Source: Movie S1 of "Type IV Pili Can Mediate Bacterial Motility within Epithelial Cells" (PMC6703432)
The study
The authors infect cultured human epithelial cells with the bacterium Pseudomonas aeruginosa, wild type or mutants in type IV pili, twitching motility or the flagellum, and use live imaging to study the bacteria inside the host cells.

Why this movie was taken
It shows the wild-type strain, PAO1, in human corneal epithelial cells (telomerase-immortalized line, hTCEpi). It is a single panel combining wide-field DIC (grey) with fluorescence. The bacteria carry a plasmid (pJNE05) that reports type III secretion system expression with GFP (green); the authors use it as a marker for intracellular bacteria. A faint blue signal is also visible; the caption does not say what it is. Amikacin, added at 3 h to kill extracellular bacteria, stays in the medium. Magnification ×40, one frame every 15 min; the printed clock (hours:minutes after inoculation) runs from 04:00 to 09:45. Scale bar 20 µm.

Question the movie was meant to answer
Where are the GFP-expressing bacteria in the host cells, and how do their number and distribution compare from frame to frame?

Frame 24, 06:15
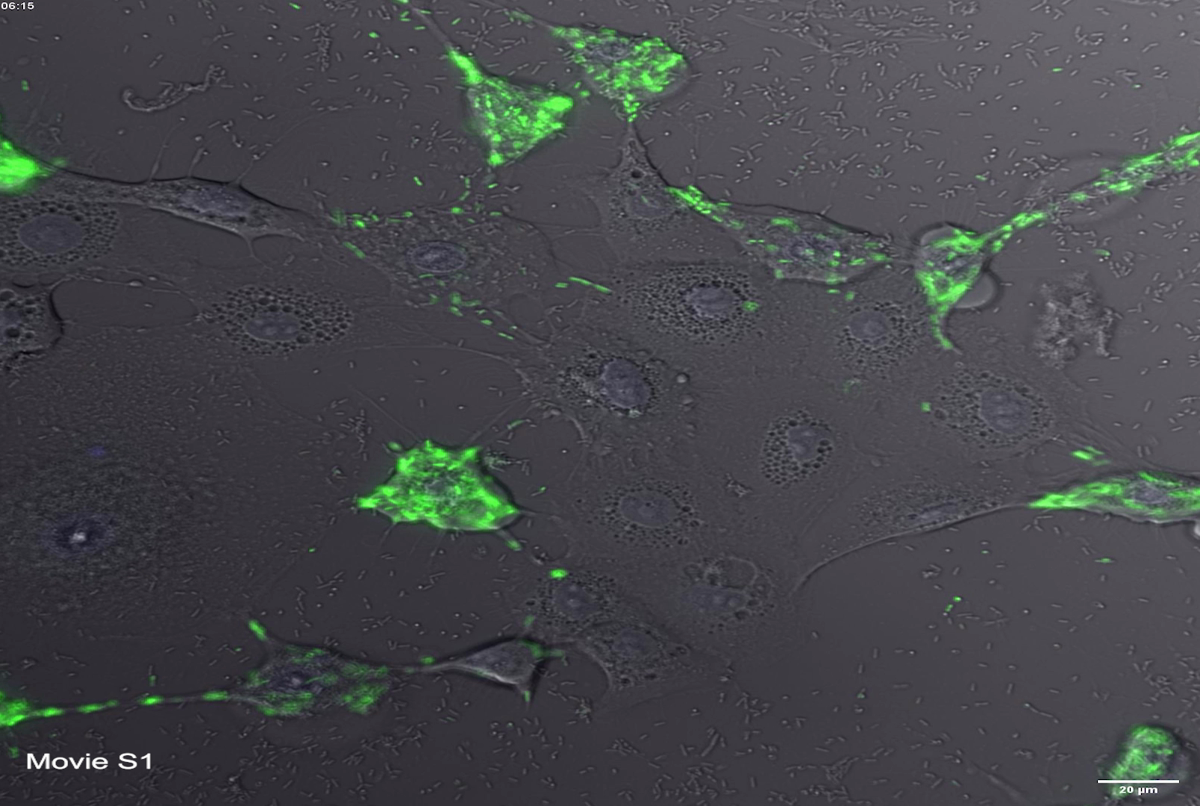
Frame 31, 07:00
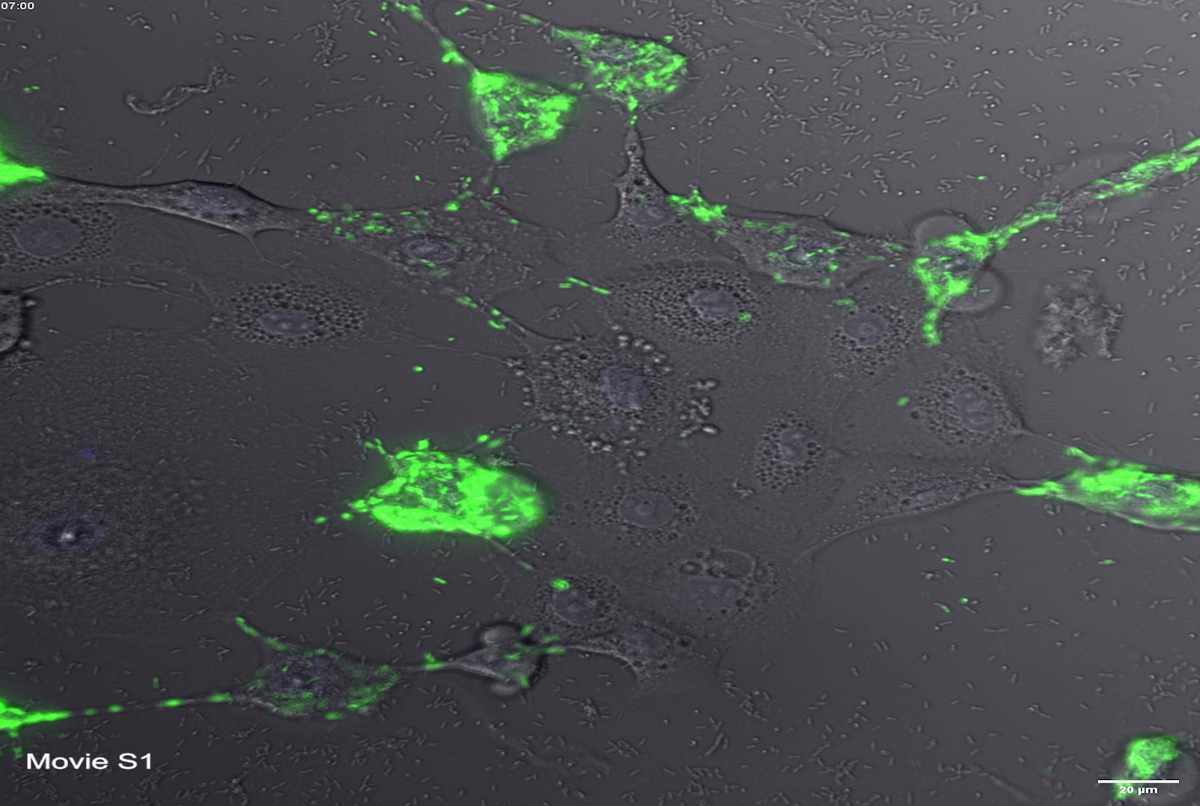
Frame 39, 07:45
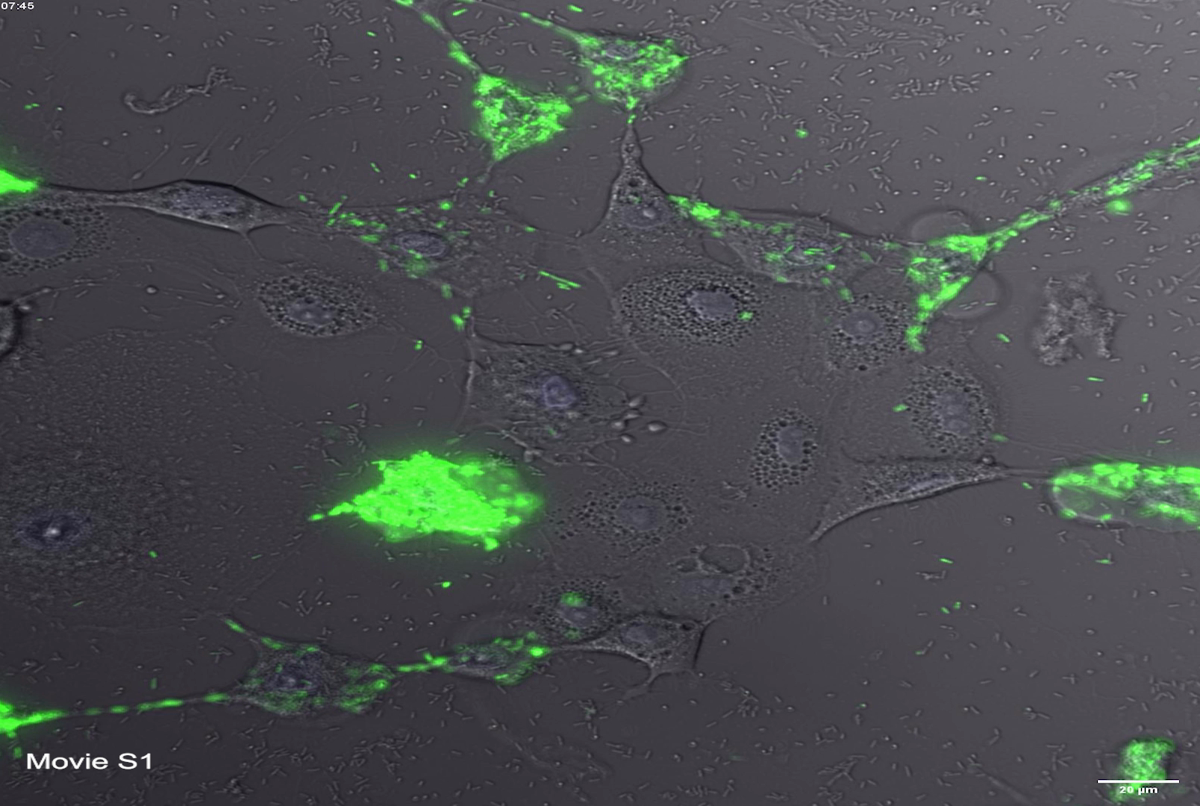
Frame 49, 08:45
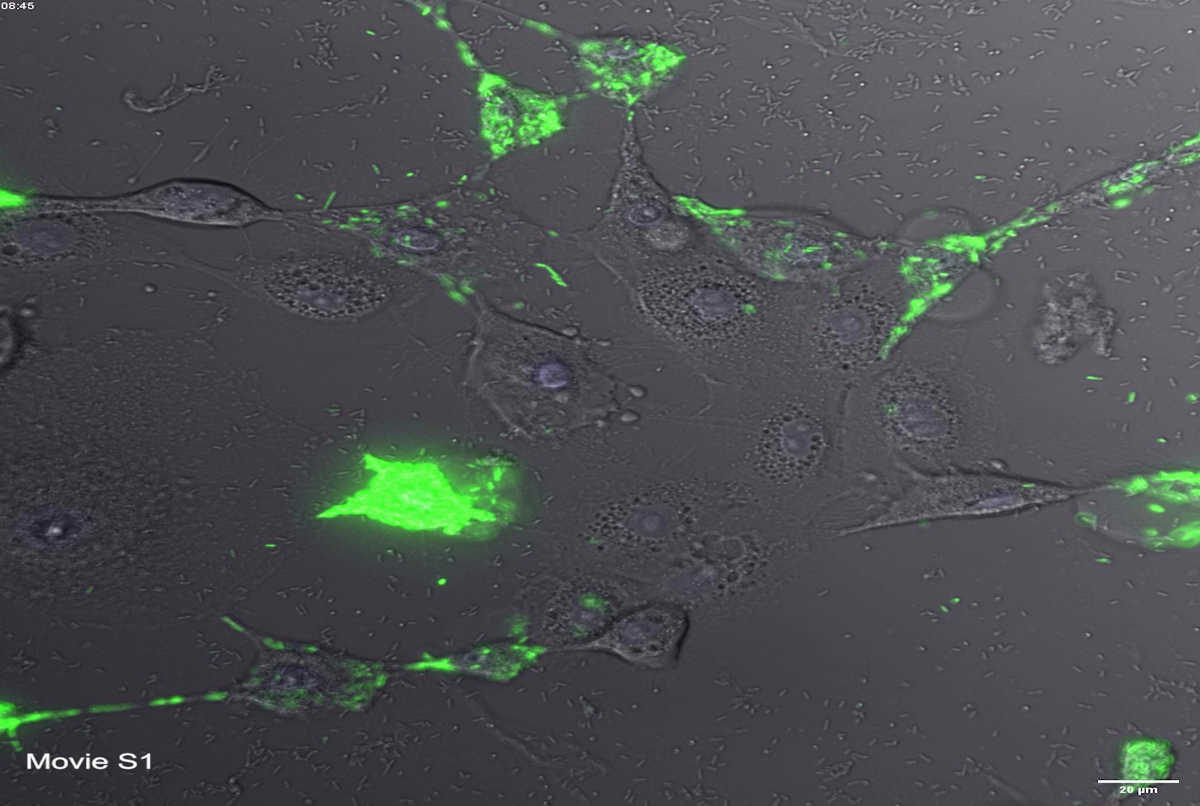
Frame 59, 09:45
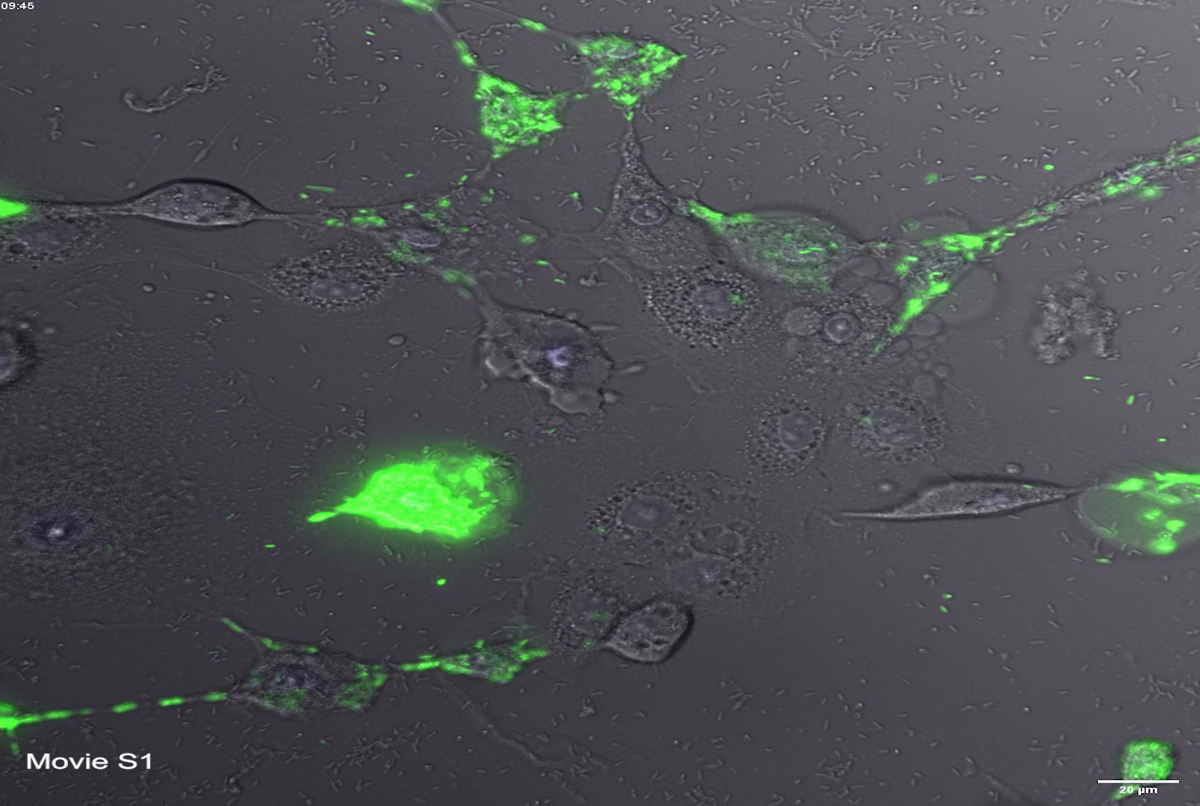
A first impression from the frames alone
Host cells with little visible type III reporter die while packed hosts persist. Seen: the thin, granular cell loses its clear vesicles between 05:30 and 05:45. The central cell retracts from 06:15, sprouts beads and blebs, then flattens with a compact nucleus by 07:30-08:15. The vesicle-rich cell collapses between 09:30 and 09:45. All three carry few or dim GFP rods at that time, while the packed stellate and upper hosts keep their outlines. Known from other work: ExoS from intracellular bacteria delays lytic death (PMC8853526), and bacteria lacking type III secretion can kill from vacuoles (PMC10597407). Inference: GFP-negative intracellular bacteria, a bystander signal or effectors injected from outside may kill these hosts, and reporter-positive bacteria may prolong the life of their own host.

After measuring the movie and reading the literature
Cells with few glowing bacteria also break down
Three infected corneal cells with few or no glowing bacteria break down in this movie, while packed cells bleb and balloon yet keep gaining glow for a while, so which group dies first cannot be settled without a death dye, and deaths of cells without visible bacteria are already published.

No dye, constitutive label or uninfected movie exists here, so the claim that low-reporter hosts die while packed hosts live cannot be tested directly. What can be checked is shape, reporter and nuclear signal in 24 distinct images.

All three named low-reporter cells do change. The thin granular cell loses its clear vesicles between 05:30 and 05:45. It carries a few dim rods beforehand, so it may be an ordinary infected host, and its nucleus does not condense. The central cell beads and retracts from 06:15 with essentially no GFP, and its nucleus shrinks by up to 43% in blue area and doubles in brightness, against one stable control nucleus. The vesicle-rich cell collapses in the last image only. About 8 of 12 low-reporter cells stay intact by eye.

The packed hosts are not undamaged. About 8 of 9 bleb, balloon or lift their membrane, five of them before the first low-reporter collapse. But blebbing is not death. In 6 of 8 blebbing hosts GFP stood at only 4-27% of its later peak when the first bleb appeared, and all ten loaded hosts reached 90% of peak only at 06:15-09:00. With amikacin in the medium, this suggests those hosts were still sealed when the granular cell collapsed. That favours the first reader on timing for the first two cells, though reporter accumulation could also explain it. GFP later falls to 48-91% of peak, and nothing here shows that packed hosts are alive at the end.

Low-reporter cells break down in all four other movies opened, five panels of which were checked in close-up. Loaded hosts differ: some bubble in S2, several keep shape in S4.

The source paper partly shows this: Fig. 1C has a PI-positive nucleus with little GFP beside a loaded PI-negative host, uncounted. Figs. S1-S3 add no host-death measure. The nearest paper states that non-occupied cells also die in this assay and that vacuolar T3SS-null bacteria kill; another shows ExoS delaying death of invaded hosts.

What killed the three cells is untested: hidden intracellular bacteria, early injected effectors, a neighbour's signal or stress all remain (inference). The only possibly fresh point, nuclear condensation in a reporter-free cell, holds for one of three cells. The finding is real in part, undecided in its contrast, and already known in kind.

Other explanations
1. Reporter-positive bacteria prolong their own host's life. For: wild type 9.5 h versus effector-null 5.2 h to permeability; packed PI-negative cell in Fig. 1C; GFP gain after blebbing until 06:15-09:00 in 10 of 10 loaded hosts. Against: 8 of about 9 packed hosts show membrane damage, and about 8 of 12 low-reporter cells stay intact. About 30%.
2. GFP-negative intracellular bacteria kill. For: unlabelled rod-like grains in or on A; checks. Against: grey rods cover cell-free areas too, amikacin-killed bacteria stick to dishes and cells, and DIC cannot place them inside. About 35% for A, 25% for B.
3. Effectors injected from outside. For: B condenses as in ExoS-induced apoptosis (PMC6145893, abstract only). Against: amikacin since 3 h, onset 06:15. About 30% for B.
4. Signal from a neighbour. For: B retracts beside A and the stellate host, D collapses beside the triangle. Against: other neighbours intact. About 15%.
5. Culture, light or antibiotic stress. Against: uninfected still panels look healthy (Fig. 1C); no uninfected movie. About 15%.
6. A is an ordinary infected host with dim T3SS-positive rods, visible before collapse. About 50% for A.
The causes overlap; figures are not meant to sum to 100%.

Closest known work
Nearest: PMC10597407 (opened, passages). Same cell line, PAO1, pJNE05, amikacin; adds PI. States not all cells were occupied and 'some nonoccupied cells also died'; vacuolar T3SS-null bacteria kill at a rate similar to wild type. Left as new here: only the morphology and timing of three such cells, one with nuclear condensation.
PMC8853526 (opened): ExoS ADP-ribosyltransferase delays PI entry in invaded hosts, per cell; GFP area in live cells rises to 7-8 h, like the GFP peaks here. Compares strains, not bright and dim hosts in one field.
PMC9765609 (opened, passages): vacuole-restricted mutant kills up to about 40% of cells.
PMC13390426 (opened, passages): dual reporter showing T3SS-on and T3SS-off intracellular populations.
PMC5930308, PMC6145893: abstracts only.

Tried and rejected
My first reading, that packed hosts were damaged earlier and so did not persist, was weakened by a check: most blebbing hosts kept gaining GFP for 1-3 h or more, so blebbing is not taken as death. GFP gain could also reflect protein accumulation, so it is not proof of life. First GFP boxes were misplaced for D, right-edge, lower-left and small lower hosts, redone; boxes are fixed and neighbours can leak in. Nuclear boxes for S2 and S4 failed as the nuclei drifted out, and S3 was barely above threshold, leaving one control nucleus. DIC correlation as a death clock rejected: S1, a quiet cell, also scores high, and B was low-contrast before its change. Hand-entered Fisher test not used. Duplicate frames and background brightening (47 to 74) do not create the collapses. Two bystander or injection searches found no closer paper.

